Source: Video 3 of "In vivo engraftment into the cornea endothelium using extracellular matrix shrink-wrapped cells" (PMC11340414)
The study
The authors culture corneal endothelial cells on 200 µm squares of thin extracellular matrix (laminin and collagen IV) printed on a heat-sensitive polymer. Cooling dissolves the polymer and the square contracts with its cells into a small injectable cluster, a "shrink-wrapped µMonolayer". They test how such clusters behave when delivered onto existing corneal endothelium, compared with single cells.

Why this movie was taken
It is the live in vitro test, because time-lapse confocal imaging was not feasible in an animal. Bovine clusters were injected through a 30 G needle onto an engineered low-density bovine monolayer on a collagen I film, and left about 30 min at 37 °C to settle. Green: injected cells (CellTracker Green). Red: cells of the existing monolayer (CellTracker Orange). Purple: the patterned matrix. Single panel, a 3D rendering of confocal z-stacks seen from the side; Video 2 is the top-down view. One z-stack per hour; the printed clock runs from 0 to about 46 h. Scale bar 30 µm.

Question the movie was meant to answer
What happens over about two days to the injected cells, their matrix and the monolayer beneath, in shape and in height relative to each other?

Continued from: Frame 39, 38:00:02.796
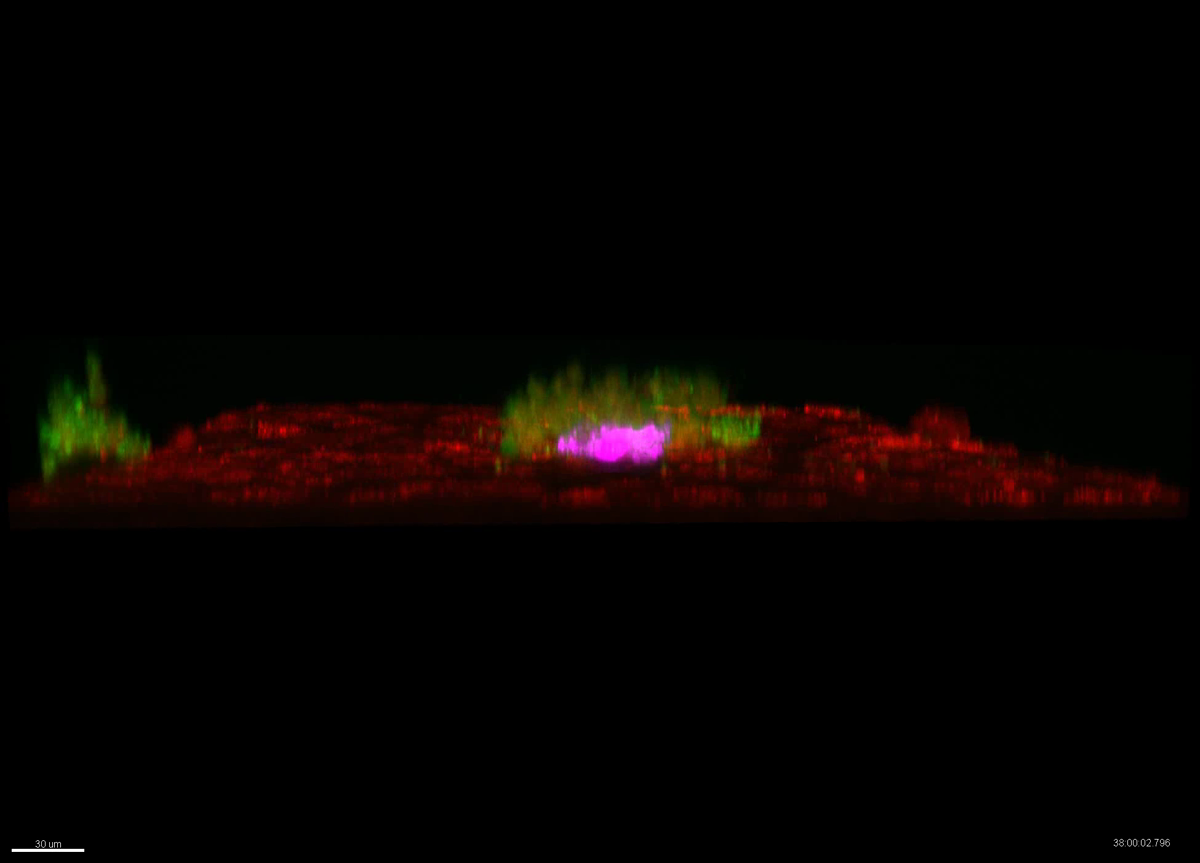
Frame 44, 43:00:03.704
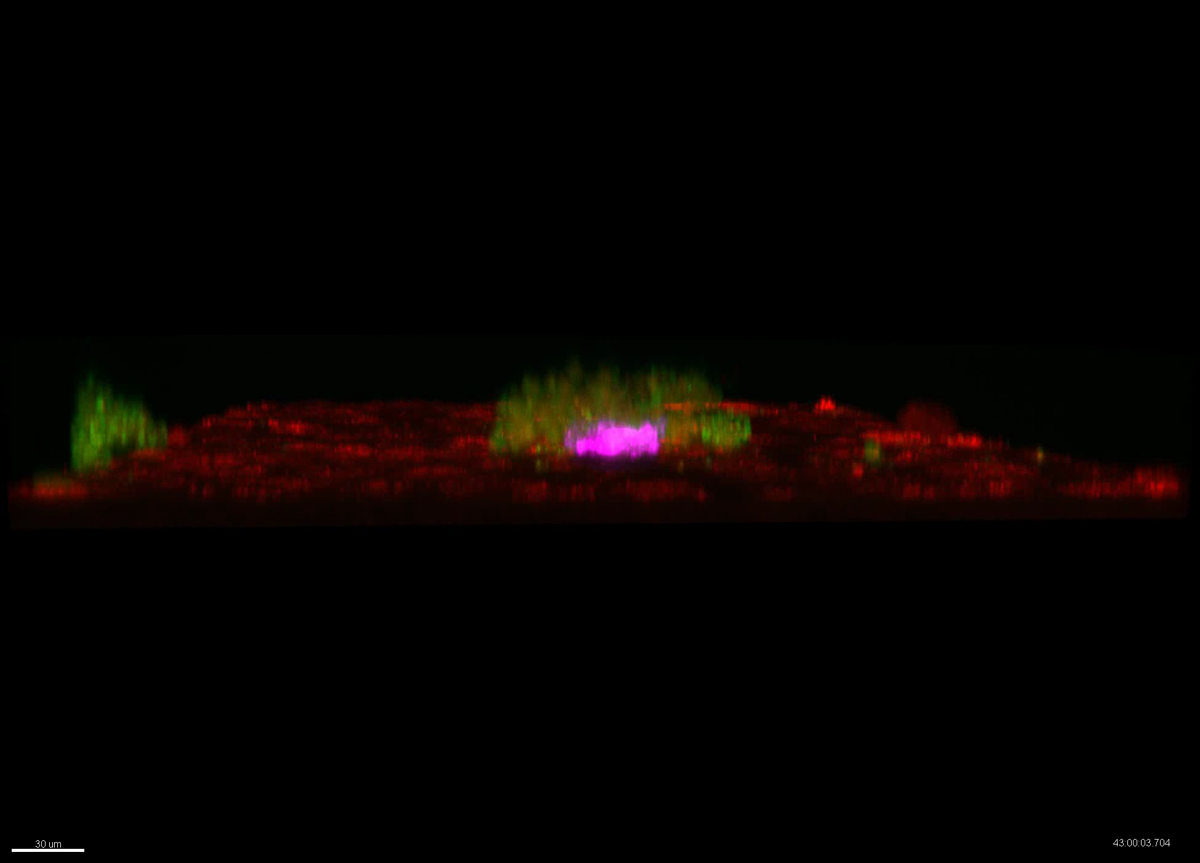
The central cluster has stopped drawing in, yet its matrix keeps compacting, so the two no longer shorten together as they did before 38 h. Over the first two hours the matrix band contracts from about 45 to 38 µm and then holds, while the footprint stays near 106–110 µm and the summit barely changes; most of the outline's small shift matches host drift. The matrix also shortens slightly in depth, by 2–3 µm, so rotation alone does not explain it, and local integrin-based pulling on the matrix fits better than tightening of the whole aggregate.

The field-edge cluster is travelling as well as compacting. Its rear moves about 9 µm and its front 4–5 µm, reaching a host body, while its base moves roughly 15–20 µm deeper across the sheet, away from the viewer. Its spire disappears by 43 h. It still stands tall.

By 41 h small CellTracker Green bodies sit on the host beyond the central cluster, and the larger one, about 45–50 µm away, stays there. They may be shed cells or fragments; at roughly 6–10 µm, they are not evidence of integration. No host opening is evident.

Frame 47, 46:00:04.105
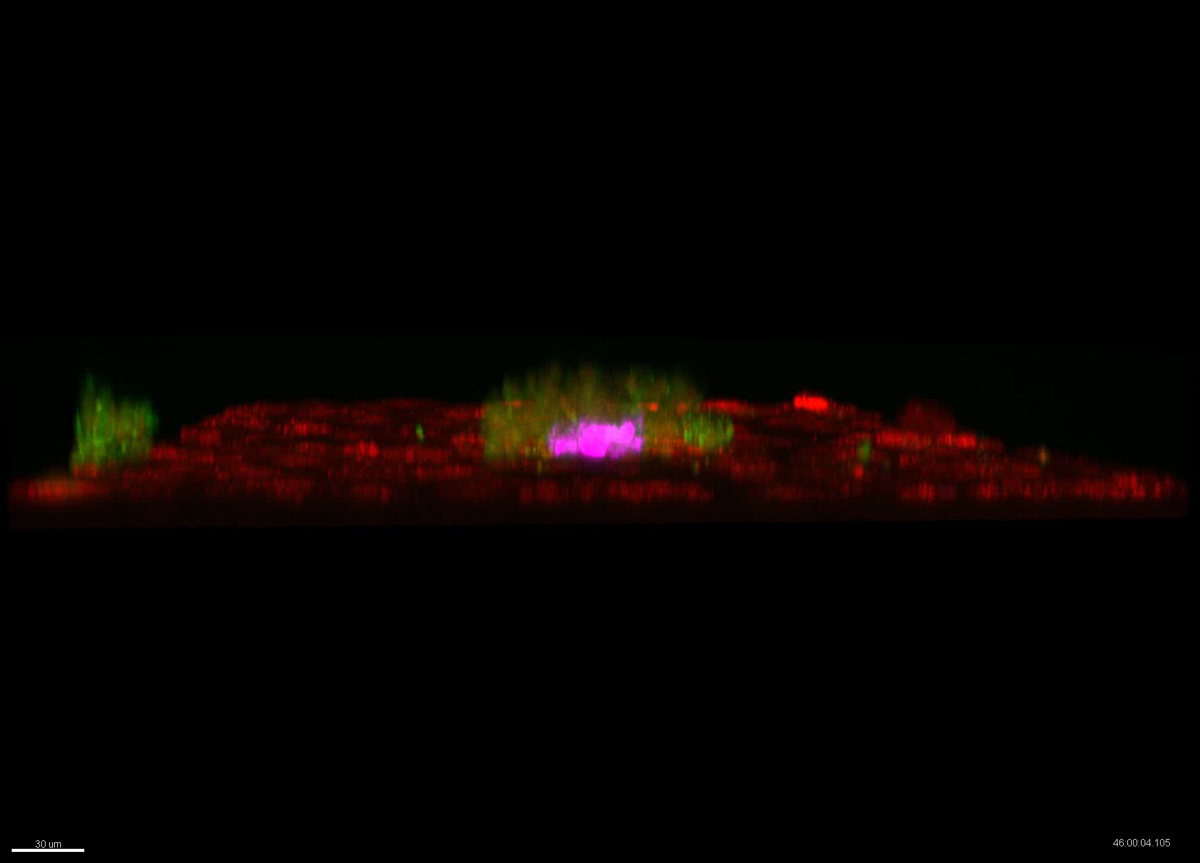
The central cluster ends the two days still creeping as a largely cohesive unit. Its matrix and trailing flank shift together by about 7 µm along a nearly fixed host, fastest in the first hour and almost stopping in the last. The opposite margin advances only 3–4 µm, so the footprint narrows to about 104 µm. The matrix stays near 40 µm long, so its earlier contraction has ended. Residual tension against uneven host adhesion fits, though slight rolling could contribute.

The field-edge cluster's front advances slightly, then withdraws about 4–5 µm while its rear holds. Near the far corner a raised, punctate host cell comes in from beyond the field edge, so its doubled width is mainly more of it entering view, and it moves toward the central cluster before easing back. A tiny CellTracker Green body on the host is probably a fragment.

Over 46 hours, the central cluster widened, lowered and gathered its matrix toward the host, but remains raised. No opening is evident, and this tilted view cannot exclude insertion of its lowest cells.

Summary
The corneal endothelium is a single sheet whose cells hold one another through junctions and the matrix through integrins. An added cluster must trade some of its internal cohesion for attachment to that sheet. Here, the central cluster began compact, about 55–60 µm wide and taller than the imaged volume. It slid and turned over the host during the first hours, and its cells loosened outward to about 100 µm by 4 h. It slowed by 8 h, and its summit dropped into view by 10 h. The footprint then held near 115 µm on the scale bar until 32 h (about 105 µm in the matching top-down movie, because the tilted view enlarges nearer objects) before narrowing by roughly a tenth along one axis by 46 h. The matrix, initially scattered through its height, formed a nearly level basal band by 27 h and a single compact mass under 40 µm across by the end, probably through integrin-based pulling. A second cluster, entering at the field edge by 10 h, swung in and out of view, then travelled some tens of micrometres along the field edge without lasting anchorage. Cohesion probably still outweighed spreading in both clusters.

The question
The movie answers this partly. The injected cells went from a tall aggregate (more than about 37 µm until 8 h) to a wider, lower mound (roughly 30 µm at 10 h and 25 µm by 19 h), then stayed near that height to 46 h. Their matrix moved down relative to the cells, from several heights at 8 h to a basal band at 27 h and a compact mass by 43 h. The host stayed broadly flat, with no clear opening around the cluster. One CellTracker Green-rich flank cell broadened from about 12 to 18 µm and settled at sheet level between 15 and 22 h, the closest thing to spreading into the host. The trend fits early settling towards the sheet, but insertion is not shown. The tilted view, fading CellTracker Green and initially cropped summit limit height measurements and could hide flattened cells or insertion underneath.

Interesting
1. Matrix compaction was largely separate from spreading. Seen from above, the matrix shrank in both directions, from about 50 × 52 µm at 15 h to 46 × 46 µm at 27 h and 32 × 36 µm at 46 h, and it was contracting from about 22 h while the footprint held. It also appears to enclose a group of cells. I am fairly confident of compaction, since turning would not shorten both directions, but less so of the cause. Myosin or integrin inhibition, viewed in orthogonal slices, would test whether cells pull it in.

2. The more mobile field-edge cluster showed no detectable matrix in any frame, whereas the steadier central cluster carried a basal mass. Retained matrix might aid anchoring. Confidence is low: there is one of each, and matrix may lie outside the volume. Compare many clusters with and without matrix, including after gentle flow.

3. The host sheet itself was on the move. Many cells in the half nearest the field-edge cluster shifted 10–25 µm in 7–11 h, while most near the opposite edge shifted only a few micrometres. Several apparently new raised bodies, including the elongated one at 25–27 h, came in from beyond the field or were two cells overlapping. One host cell domed up by 7 h and a raised body remained there to 46 h, so neither division nor shedding is shown. Weakly labelled gaps between host cells also shrank from about a tenth of the field in the first 20 h to about 1% by 32 h, perhaps as cells spread, perhaps as dye redistributed. Junction and nuclear reporters, plus cluster-free controls, would separate crowding, crawling and any response to the cluster.

